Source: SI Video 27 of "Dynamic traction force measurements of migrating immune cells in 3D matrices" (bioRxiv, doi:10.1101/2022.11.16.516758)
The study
The authors develop a method, with open software, that computes the forces cells exert on a surrounding 3D fibre gel from how the gel deforms in image stacks. They apply it to immune cells, nerve axons, liver fibroblasts and intestinal organoids.

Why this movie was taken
It is the axon test case. Eye explants from Xenopus laevis embryos (stage 35/36) were embedded in 1.0 mg/ml collagen and filmed from about 29 hours later, without drug treatment. The movie shows retinal ganglion cell axon growth cones by confocal reflection, a label-free greyscale signal used here to image the collagen fibres; there is no fluorescent marker. Each frame is a maximum projection of a volume about 124 x 124 x 10 µm. Stacks were taken every 5 min; the printed clock reads hours:minutes:seconds. Scale bar 25 µm. Single panel. After the full sequence, selected intervals are replayed forward and backward, so the clock can jump or reverse.

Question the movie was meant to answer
Do axon growth cones deform the surrounding collagen network as they develop, and if so, when and where?

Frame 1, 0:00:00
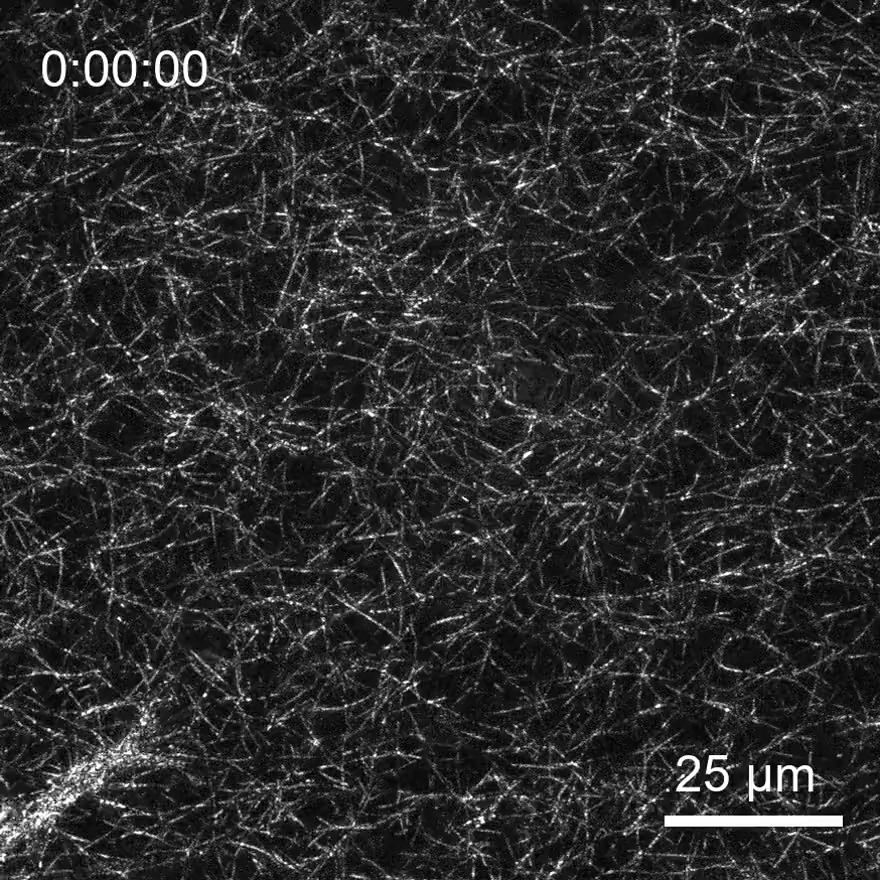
Retinal ganglion cell axons have grown out of a Xenopus eye explant into a collagen gel, and their leading end has just entered this volume. Each axon is led by a growth cone. In work on other substrates, actin polymerises at the growth cone's edge and flows rearward, driven partly by myosin II. Where adhesion receptors couple that flow to the matrix, the cone pulls on its surroundings and the axon advances. Here the collagen fibres act as the force gauge: a pull should draw fibres toward the cone, and a release should let them spring back. Xenopus growth cones are generally weak pullers, so whether they move a 1.0 mg/ml network at all is a real question.

At this moment the axonal structure is a dense, granular, strongly reflecting band about 30 µm long. It is several micrometres wide, too thick for one axon shaft, so it is probably a bundle with one or more growth cones at its front. The front tapers and splits into two short prongs, and some fibres run into them. That could mean tension, contact guidance or chance, and some of the brightness could be gathered collagen. Farther away the network is an open mesh with no obvious focus of pulling. A single frame cannot show displacement, so this is the reference state.

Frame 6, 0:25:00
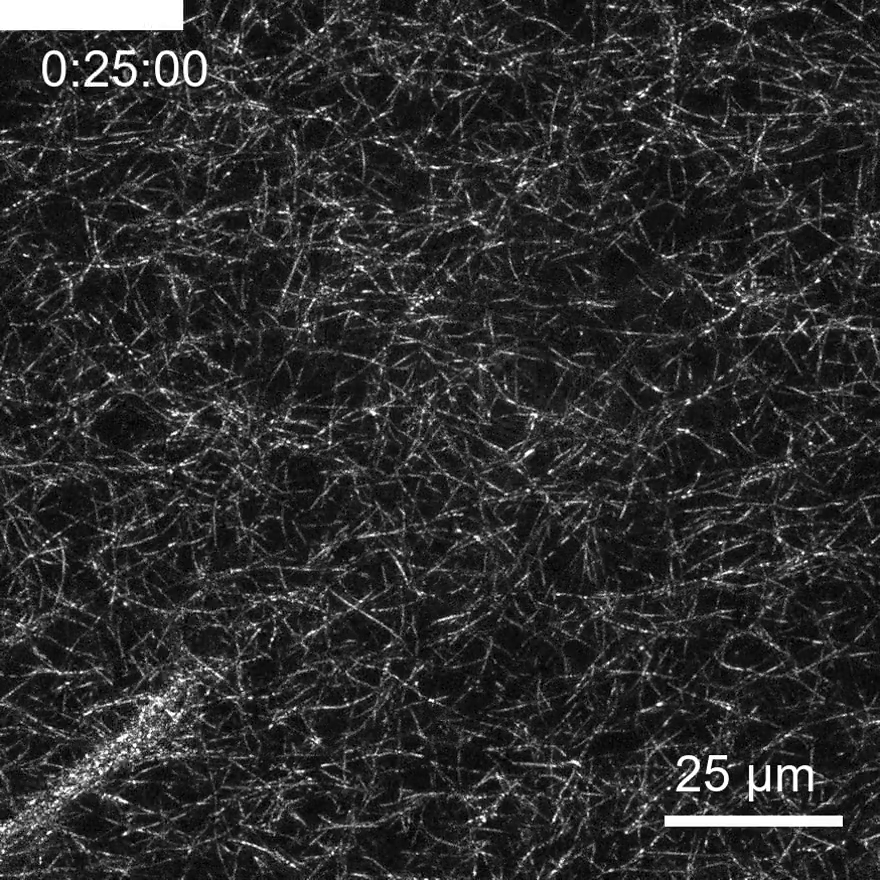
The growth cone, or a small group of them, is advancing through the gel and pulling weakly on it. Its front gains roughly 10 µm in 25 min, about 25 µm/h. One of the two prongs leads: the one angled further from the bundle's axis lengthens over the first 15 min, then the granular body fills in behind it and broadens by 20-25 min, while the other prong gains little. That order fits protrusion followed by engorgement, in which actin-driven extension is followed by microtubules and organelles moving in, though neither is visible here. Behind the front, the band becomes narrower and dimmer, as if the shaft is consolidating, although a change in depth could do the same.

Once stage drift is removed, collagen within about 20 µm of the cone has shifted inward by roughly 0.1 µm on average. Distant gel shows no such convergence. Most of this builds up in small steps between 0:05 and 0:15 and again after 0:20, so the pull is intermittent. It is probably actomyosin flow coupled to the fibres through adhesions, but neither is labelled.

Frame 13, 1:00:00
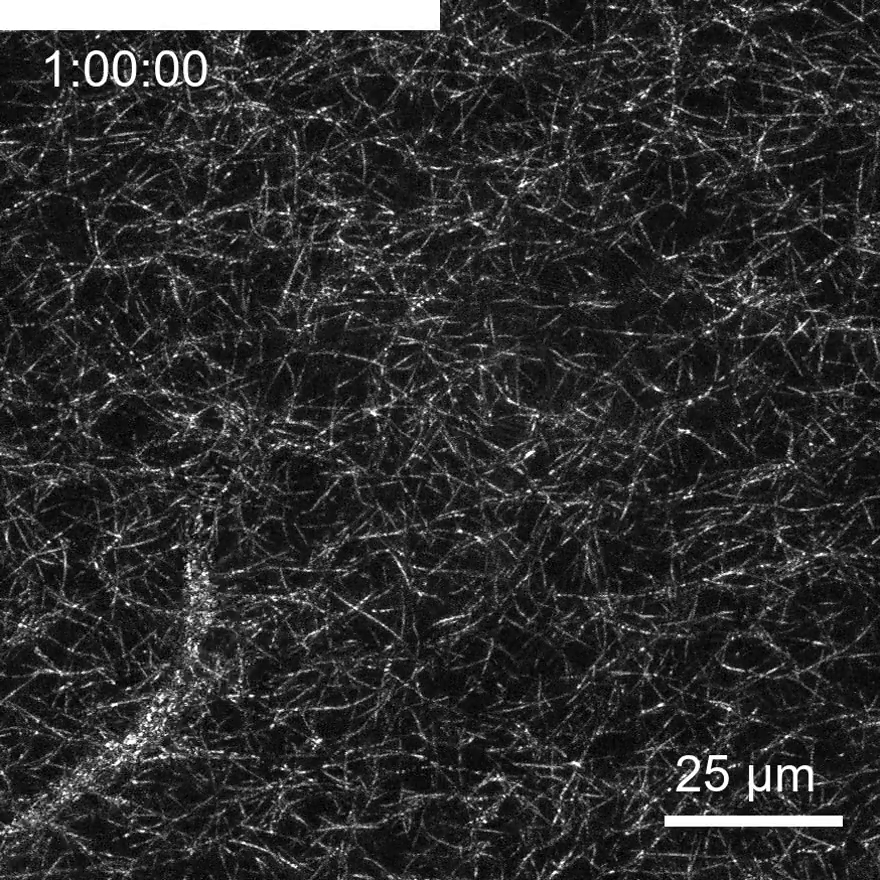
The growth cone turns by about 45-50° through branch selection rather than by bending its whole shaft, and it pulls on the gel as the new branch shoots out. From 0:25 to 0:35 the front gains little. Between 0:35 and 0:50 it sends a thin, beaded process roughly 20 µm off the old axis, several times the earlier average rate, while shorter side protrusions spread from the same bend. The tip then slows, and by 1:00 granular material has filled much of the thin process while the side protrusions have shrunk. This second round strengthens the protrusion-then-engorgement reading: probably actin-led exploration, then microtubules and organelles committing to one branch. A second axon leaving the bundle could look similar.

The largest inward step of the gel so far comes at 0:35-0:40, centred near the base of the new process, about 0.03 µm on average over the surrounding 20 µm. Between 0:55 and 1:00 the collagen around the bend springs back outward by a similar amount, as the side protrusions are withdrawn. A lost grip there is the simplest reading. What steered the turn is not visible.

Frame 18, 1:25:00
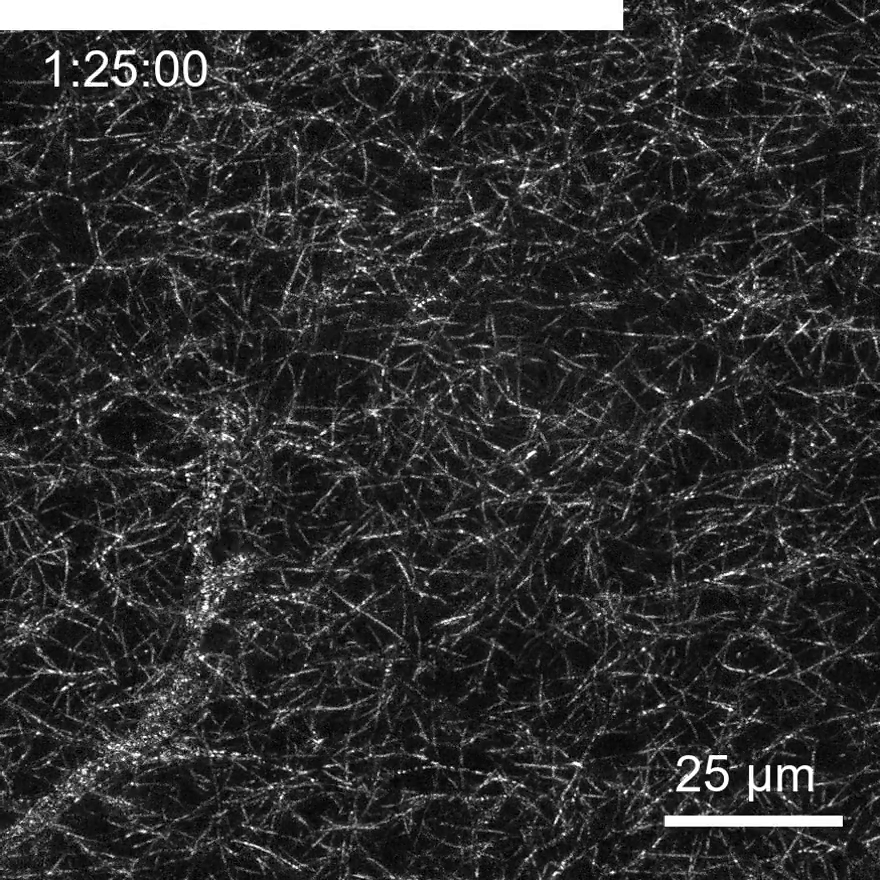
The leading axon keeps to the branch it chose, and a second site of outgrowth now appears behind its tip. The tip gains about 15 µm in 25 min (roughly 35 µm/h) along the new axis. The process is sparse and beaded at first, then more continuously granular by 1:25, as in the earlier protrusion-then-filling rounds.

Behind it, a bright swelling in the shaft moves forward about 5 µm between 1:05 and 1:15, then stalls and sends out a short side process that reaches about 5 µm by 1:25. This could be a follower growth cone travelling along the pioneer in the bundle, or interstitial branching where transported material has collected; reflection cannot separate them. The shaft near the old bend narrows by 1:20 and is broader and more diffuse at 1:25, perhaps as more material arrives or its axons spread apart.

The gel is pulled toward the leading axon again at 1:00-1:05, but part of this is given back at 1:10-1:15, leaving a net inward shift of only 0.01-0.03 µm around the tip. The axon therefore makes this advance with little net draw on the collagen.

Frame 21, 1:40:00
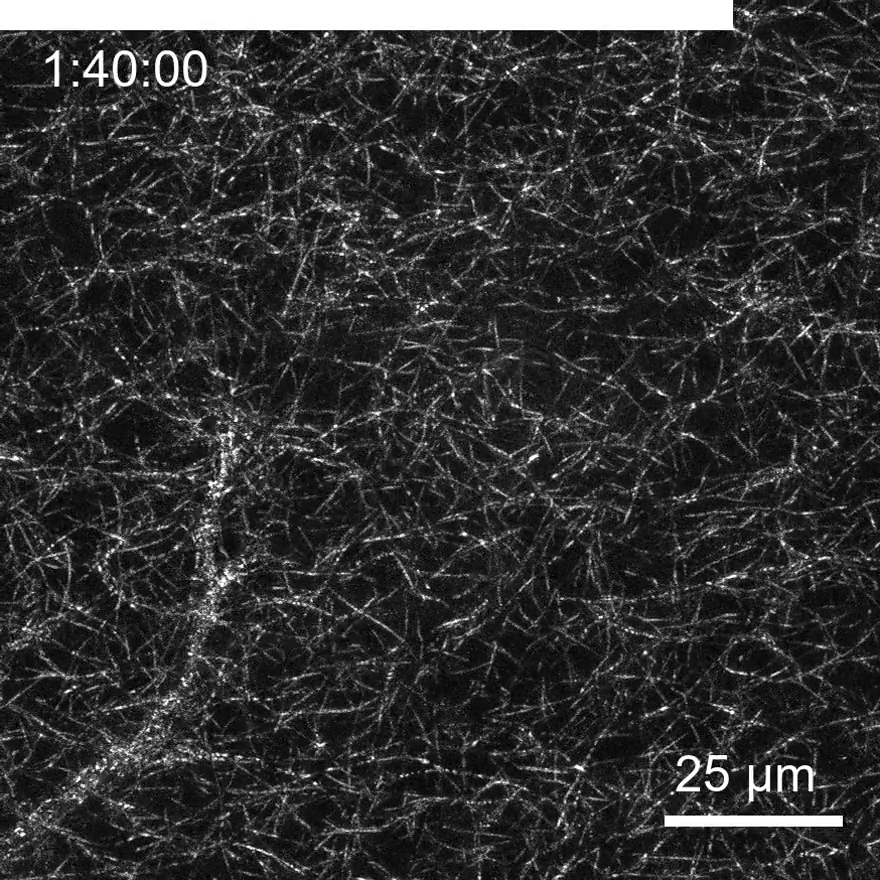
The growth cone now makes its strongest pull so far, while its tip gains little, if anything, in 15 min. Between 1:25 and 1:30 collagen converges on the leading tip by about 0.07 µm on average within 20 µm and 0.04 µm out to 35 µm. The gel stays drawn in through 1:40. The focus shifts during these minutes too, but the neighbouring intervals shift as much without such a burst of convergence, so the pull is probably real.

At the same time a compact, strongly reflecting mass appears in the shaft about 10 µm behind the tip. The brightest material then lies about 7 µm closer to the tip at 1:35 and is spread along the distal shaft by 1:40, where sparse beads have become a more continuous band. This looks like organelles and cytoplasm moving forward, the engorgement step again, but a follower growth cone or an actin-rich wave could look the same. Whether the contraction drives this movement or merely coincides with it cannot be told.

The side process is not yet a stable branch: it splays into fine fingers at 1:30, fades by 1:35, and is a short, brighter stub at 1:40. The shaft near the old bend narrows and widens again, so its earlier broadening was probably a passing fluctuation.

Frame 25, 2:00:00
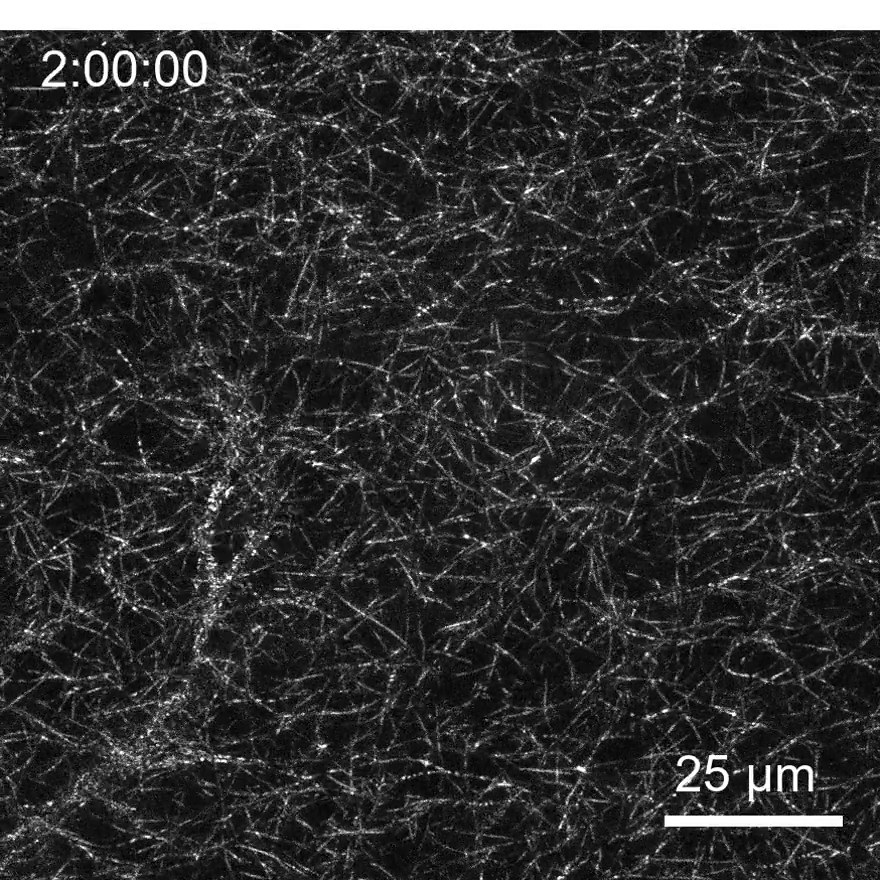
The axon now has two outgrowth sites, because the side process has regrown into a branch, and the gel around them is pulled and released in turn. The branch lengthens from a stub to about 10 µm by 1:50, with a bright, compact tip and an open gap between it and the main shaft. By 1:55 the distal part has dimmed or pulled back, and at 2:00 a broader, sparser process again follows the same path. Repeated use of one path suggests the branch base persists while actin-driven protrusion at its tip cycles, though a follower growth cone leaving the bundle remains possible.

The leading end barely advances. It sends a short process obliquely forward by 1:55, then spreads into a diffuse fan at 2:00, probably exploratory filopodia. The trailing bundle also looks more diffuse.

Collagen near the two sites relaxes slightly by 1:45, is drawn in by about 0.05 µm as the branch extends to 1:50, relaxes again by 1:55 as its tip withdraws, and is drawn in once more by 2:00. The second relaxation coincides with a focus shift and is less certain. By 2:00 the pull centres between the main tip and the side branch, so both may grip the fibres.

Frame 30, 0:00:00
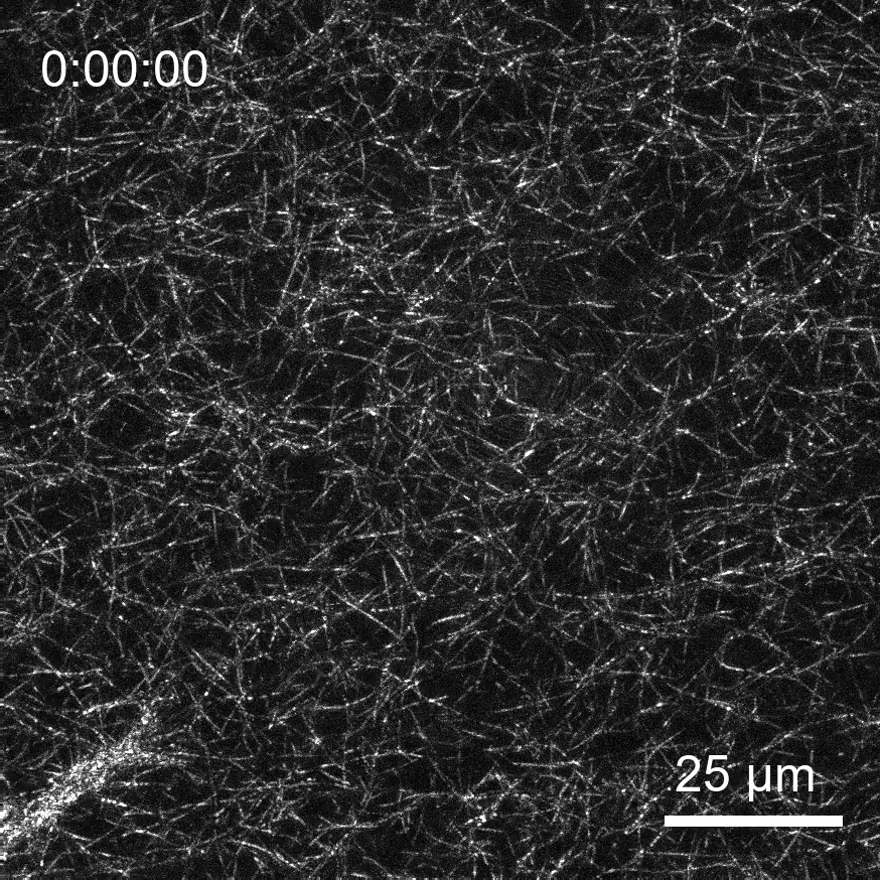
The clock has jumped back to 0:00:00, so this is a replay of the starting state, not an axon withdrawing. Read forward, the two states show that the axon system gained roughly 45-50 µm in 2 h, about 20-25 µm/h on average. The bursts noted earlier therefore alternated with slower filling and branching. The dense bundle at the start ends as a sparse, diffuse trailing region feeding a turned shaft and a side branch. That fits material moving forward or axons spreading apart, though a depth change could also dim it.

The collagen in the axon's future path is already an open mesh, with no obvious continuous track through it. Stage drift over the two hours is about 1.3 µm. With that removed, fibres within about 20 µm of the axon end up about 0.16 µm closer to it, against about 0.02 µm at sites elsewhere in the gel. The pulls therefore leave a small net inward draw that outlasts their partial releases. It is far too slight to compact the collagen visibly.

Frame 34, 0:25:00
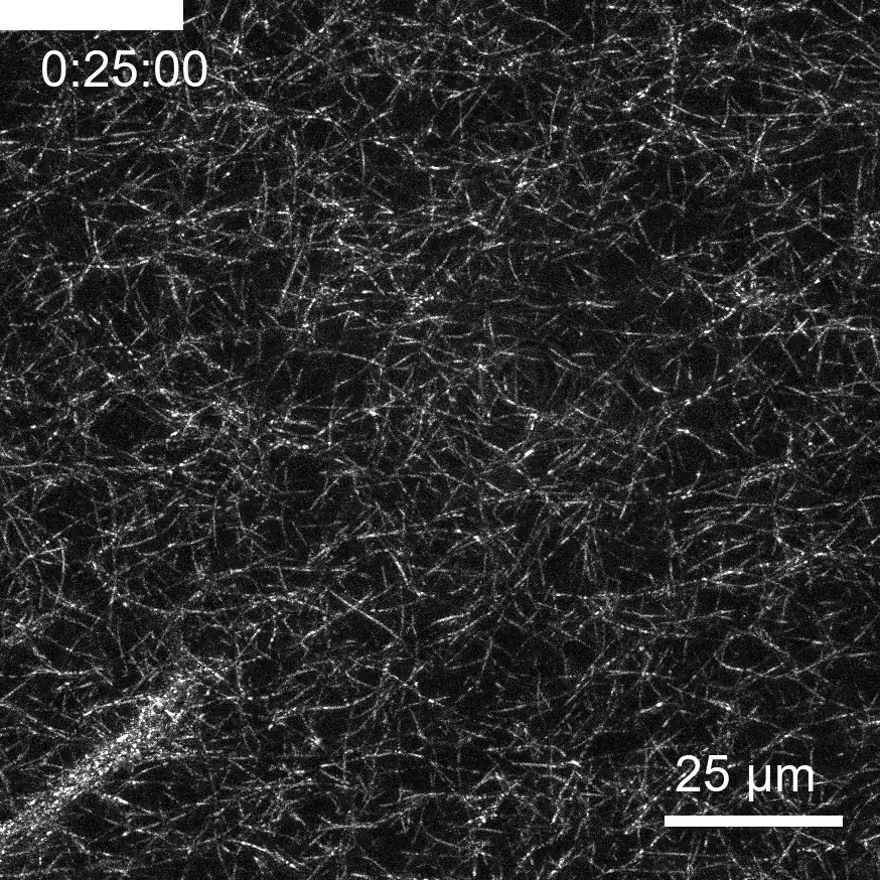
The axon's leading end is shown repeating its first advance, because this is a replay of the same 25 min and not a new growth episode. The front again gains about 9-10 µm, and granular material fills and widens the leading prong to nearly 10 µm across, supporting the protrusion-then-engorgement reading. The other prong stays a faint streak on the same line, so it may partly be collagen fibres and not a competing axon branch.

The two replayed states are aligned with each other, so stage drift cannot explain what differs between them. Collagen close to the cone shifts toward it by about 0.1 µm on average, and distant collagen shows no shared movement. Single fibres therefore stay within a micrometre of their starting positions, yet they move together, which is what a weak pull transmitted through the network should look like. Two endpoints cannot show whether a stronger pull came and relaxed in between.

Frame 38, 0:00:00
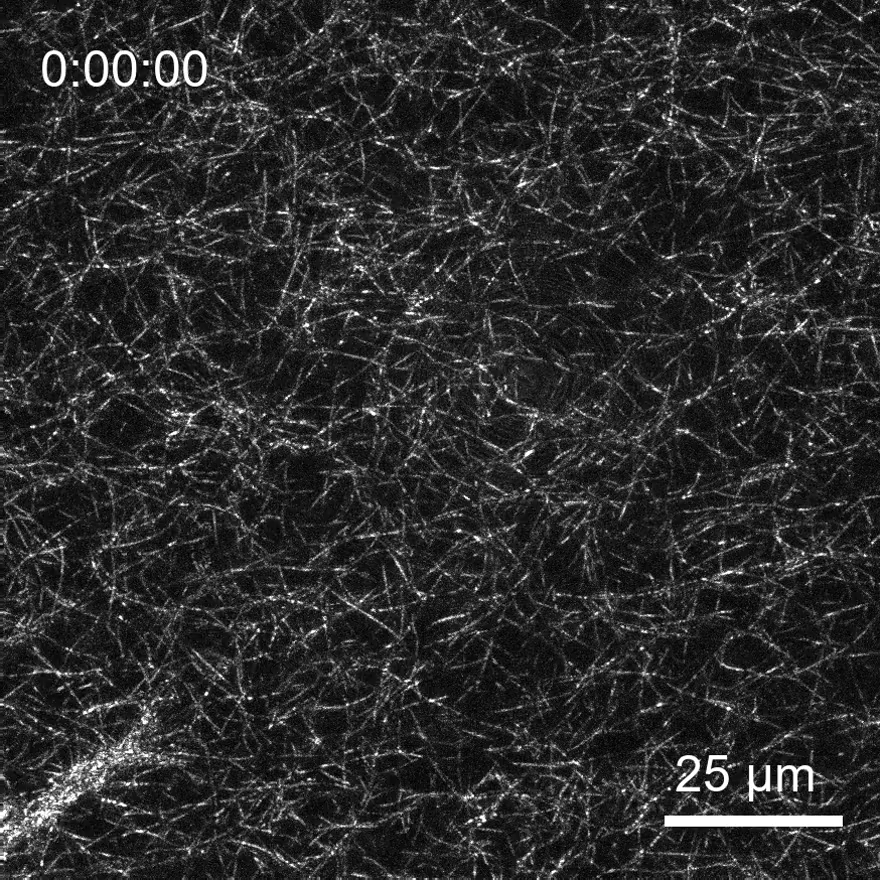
The axon has not retracted. The clock is back at 0:00:00, so this is the starting state shown again, and any fibre that seems to spring back here is not evidence of elastic release.

The pair shows how the growth cone pulls. By 0:25 fibres ahead of it have moved back toward it by about 0.07 µm on average. On its two flanks fibres have moved inward, by about 0.05 µm on one side and 0.13 µm on the other. Traction directed inward at the sides is also typical of rat sensory growth cones on soft flat gels (PMC4624864). At the start, the leading prong has just reached a fibre lying across its path. The cone then advances beyond it, yet the part still visible beside the cone stays within roughly half a micrometre. The cone therefore tugs the network by only about a hundredth of the distance it advances, so it probably slips along or past most fibres and does not haul them in.

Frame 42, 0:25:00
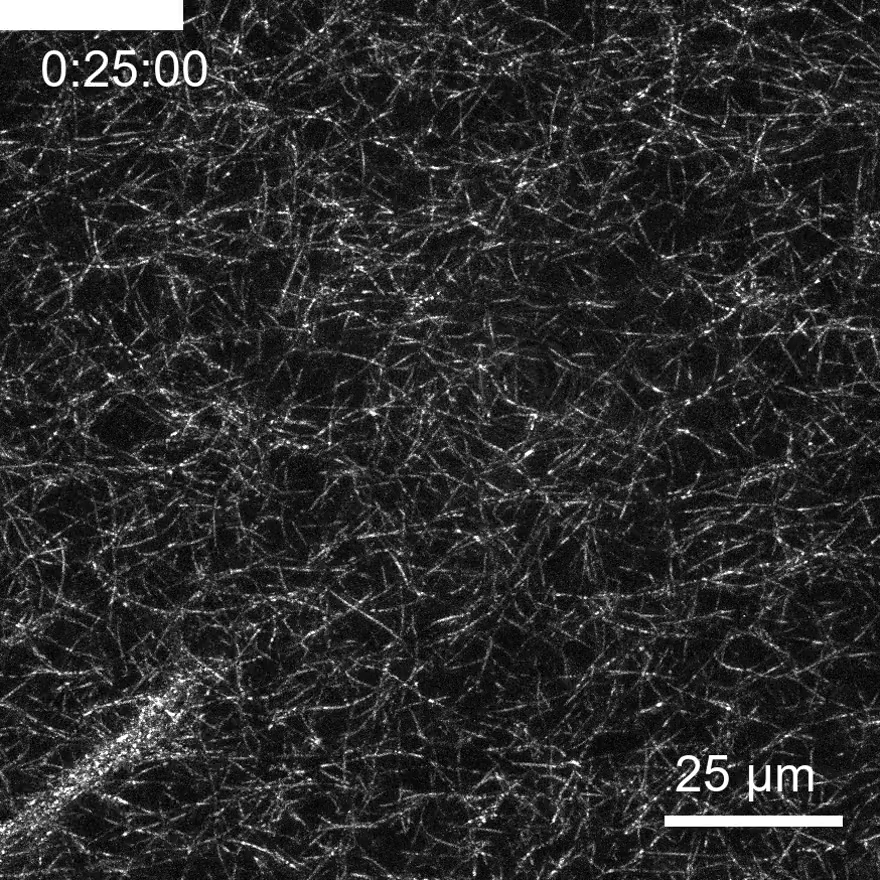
The growth cone has not made a new advance: this replay shows the same 25 min of protrusion and filling, so it adds no second sample. It does show how far the pull reaches. The average inward shift of the collagen is about 0.1 µm within 15 µm of the cone, about 0.04 µm at 20-30 µm and about 0.02 µm beyond 30 µm. The deformation therefore fades with distance but extends several cone widths into the gel, as expected when connected fibres carry tension outward. Fibres a few micrometres from the tip, and the one touching the cone's flank, still stay within a few tenths of a micrometre, so the force is small.

The contact zone itself remains uncertain. Two parallel oblique fibres just ahead are distinct at 0:00 but cannot be traced confidently once the cone arrives. The cone may have pulled or tilted them, or its granular body may simply overlap them.

